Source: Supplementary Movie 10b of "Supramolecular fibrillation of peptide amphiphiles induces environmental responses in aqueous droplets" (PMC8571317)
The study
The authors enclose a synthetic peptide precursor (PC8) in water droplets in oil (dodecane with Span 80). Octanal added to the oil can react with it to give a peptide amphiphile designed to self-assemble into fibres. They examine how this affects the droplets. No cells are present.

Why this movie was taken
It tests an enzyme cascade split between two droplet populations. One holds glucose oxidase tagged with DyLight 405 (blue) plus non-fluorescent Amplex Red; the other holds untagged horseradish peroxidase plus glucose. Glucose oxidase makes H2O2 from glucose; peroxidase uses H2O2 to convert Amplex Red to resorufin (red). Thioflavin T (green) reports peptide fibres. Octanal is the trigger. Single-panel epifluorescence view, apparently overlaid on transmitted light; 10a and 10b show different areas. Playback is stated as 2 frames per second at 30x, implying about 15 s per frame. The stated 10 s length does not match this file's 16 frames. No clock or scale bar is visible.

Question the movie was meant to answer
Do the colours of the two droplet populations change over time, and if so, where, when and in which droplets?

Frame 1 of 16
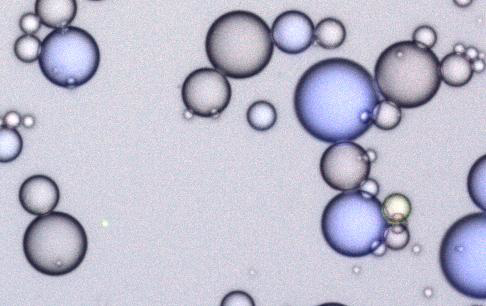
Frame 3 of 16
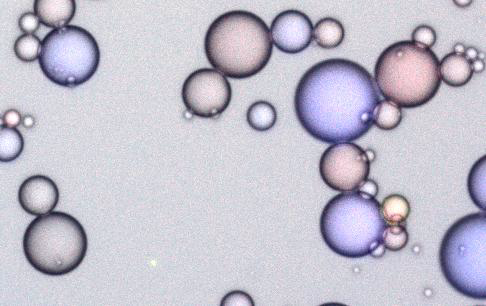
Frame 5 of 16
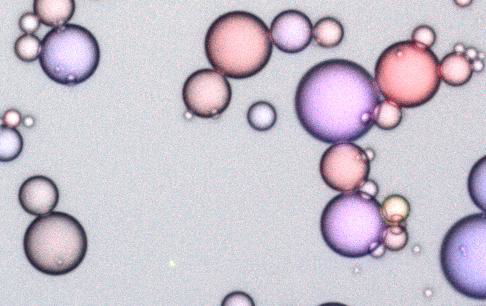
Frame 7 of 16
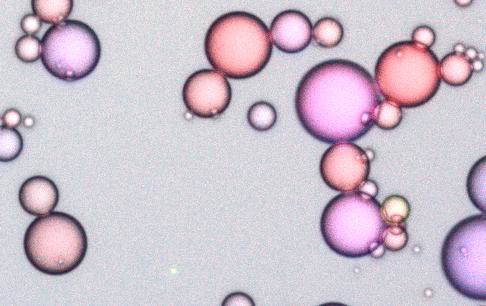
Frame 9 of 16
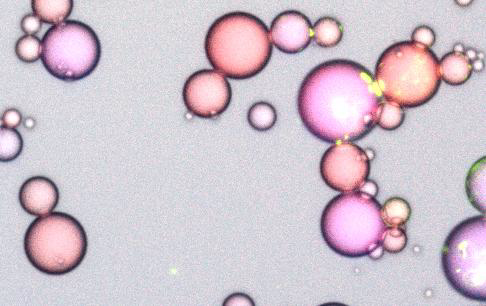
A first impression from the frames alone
Most of the cascade runs before any contact fibre is detectable. Seen: resorufin rises in peroxidase droplets from frames 2-3, and the leading droplet is strongly red by frames 5-6. Thioflavin T bands at its contact appear only at frame 9. The fibre burst is not followed by a comparable jump in resorufin, though clipped centres limit this reading. Inference: visible fibres cannot be the route for most of the early exchange. Sub-visible fibres, unassembled amphiphile changing permeability, or micelle transport through oil could be. Visible fibres may be a later product of the same trigger.

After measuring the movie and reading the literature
Droplets redden before visible fibres, as authors report
In most droplets the larger part of the red product of the two-enzyme reaction appears before any peptide fibre can be seen; the order repeats in a second movie, but the authors plotted it from this very movie and explained it by fibres too small to see.

What is untested comes first: the movies cannot show what carries the early exchange. Octanal without peptide, pre-made non-assembling amphiphile, and high-resolution imaging of droplet contacts are needed, and none is in the data.

Two droplet populations hold the two halves of an enzyme pathway, so red resorufin can form only if small molecules cross between them. The first reader saw red well before visible fibres. That is correct. In this movie red rose before the droplet's own green in 12 of 12 droplets, and mean thioflavin T stayed within 3 counts of baseline at all 8 contact regions through frame 8. Two regions had a few early bright pixels, one beside a droplet already green at the start. Clipped red prevents measuring 'most' here. Movie 10a is nearly unclipped: the order holds in 17 of 17 droplets, and more than half of the red came before green in 13 of 17 (7 of 9 peroxidase, 6 of 8 oxidase). The four exceptions, 0.24-0.49, narrow the claim to most droplets. Without octanal almost nothing happens.

In the rhodamine movies 6b and 7b the reverse holds: dye in the oil enters only with visible fibres.

The finding is not new. The paper says red appears before microfibrillation and attributes it to unresolved nanofibres. Supplementary Fig. 12b plots both signals from this very movie, with resorufin at about 70% before the green step. Its non-assembling peptide control still gave about a third of the signal, and it names amphiphile-assisted transport as a second route.

The interpretation is partly supported. Visible fibres are not needed for most early exchange in most droplets. Three peroxidase droplets with no visible oxidase contact also reddened first, which suggests a route through oil; surfactant-borne resorufin leakage is known, though slower. Against this, contact droplets redden about 2.5-fold more and assembling peptide gives threefold more, both expected of unseen nanofibres. I judge both routes likely to contribute.

One caution remains, as inference. PC2 is almost unreacted for 960 s in the competition assay, while its cascade signal rises within 130 s. Octanal itself may therefore promote part of the exchange, and the control may differ in amphiphile amount as well as fibres. The samples differ in composition, so this is only a question for a further experiment.

Frames are about 30 s apart, not 15 s.

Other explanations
1. Sub-visible nanofibres carry the early exchange (the authors' cause). For: STEM at 30 s, PC8 over PC2, faster contact droplets. Against: grids were cast from samples in MES buffer, so contacts were not imaged; droplet thioflavin T minus oil is flat to frame 8 in 5 of 5 droplets, though thin fibres may not register. About 0.5 as a substantial contributor, not exclusive of the best explanation.
2. Leakage without octanal. Against: Movie 11 nearly flat and low black curve in Fig. 4d. About 0.03 as main route.
3. Bleed-through, display scaling or bleaching. Against: red rises while green is flat; one isolated droplet's green jumps by about 30 with red 72 to 72. About 0.02.
4. Thin or out-of-focus contact fibres missed. For: small early brightest-pixel rises at 2 of 8 contact regions. Against: mean green flat at all 8. About 0.15 for a minor share.

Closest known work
Nearest: PMC8571317 (source, opened): same observation from the same movie, plotted and explained, with the PC2 control. Left as new: only an unproven caution about that control.
PMC4735829 (opened): surfactant assemblies carry resorufin between water droplets through fluorinated oil, more so near contact. Same route; no fibres, different oil, hours rather than minutes.
PMC6778136 (opened): about half of resorufin transfers between droplets in 30 min. Same dye; slower, no trigger.
PMC12865034 (abstract only): small substrates and products transfer between droplets.
PMC12934255 (abstract only): peptide fibres speed the same enzyme pair inside droplets, not between them.

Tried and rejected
Post-burst red in clipped centres (up to about 79% of pixels saturated). Rim red as a substitute (droplets moved). Automatic circle detection in 10a mostly found background, so its counts were discarded for hand-placed circles. Early ThT of about 0.1 in Fig. 12b as a nanofibre sign: green also rises in the oil between frames 1 and 2 (212 to 216; 12.6 to 18.7) and droplet-minus-oil green is flat, so probably an illumination step (inference). The 15 s frame interval. Claim of 84-91% for peroxidase droplets in general (narrowed to 7 of 9 above half).

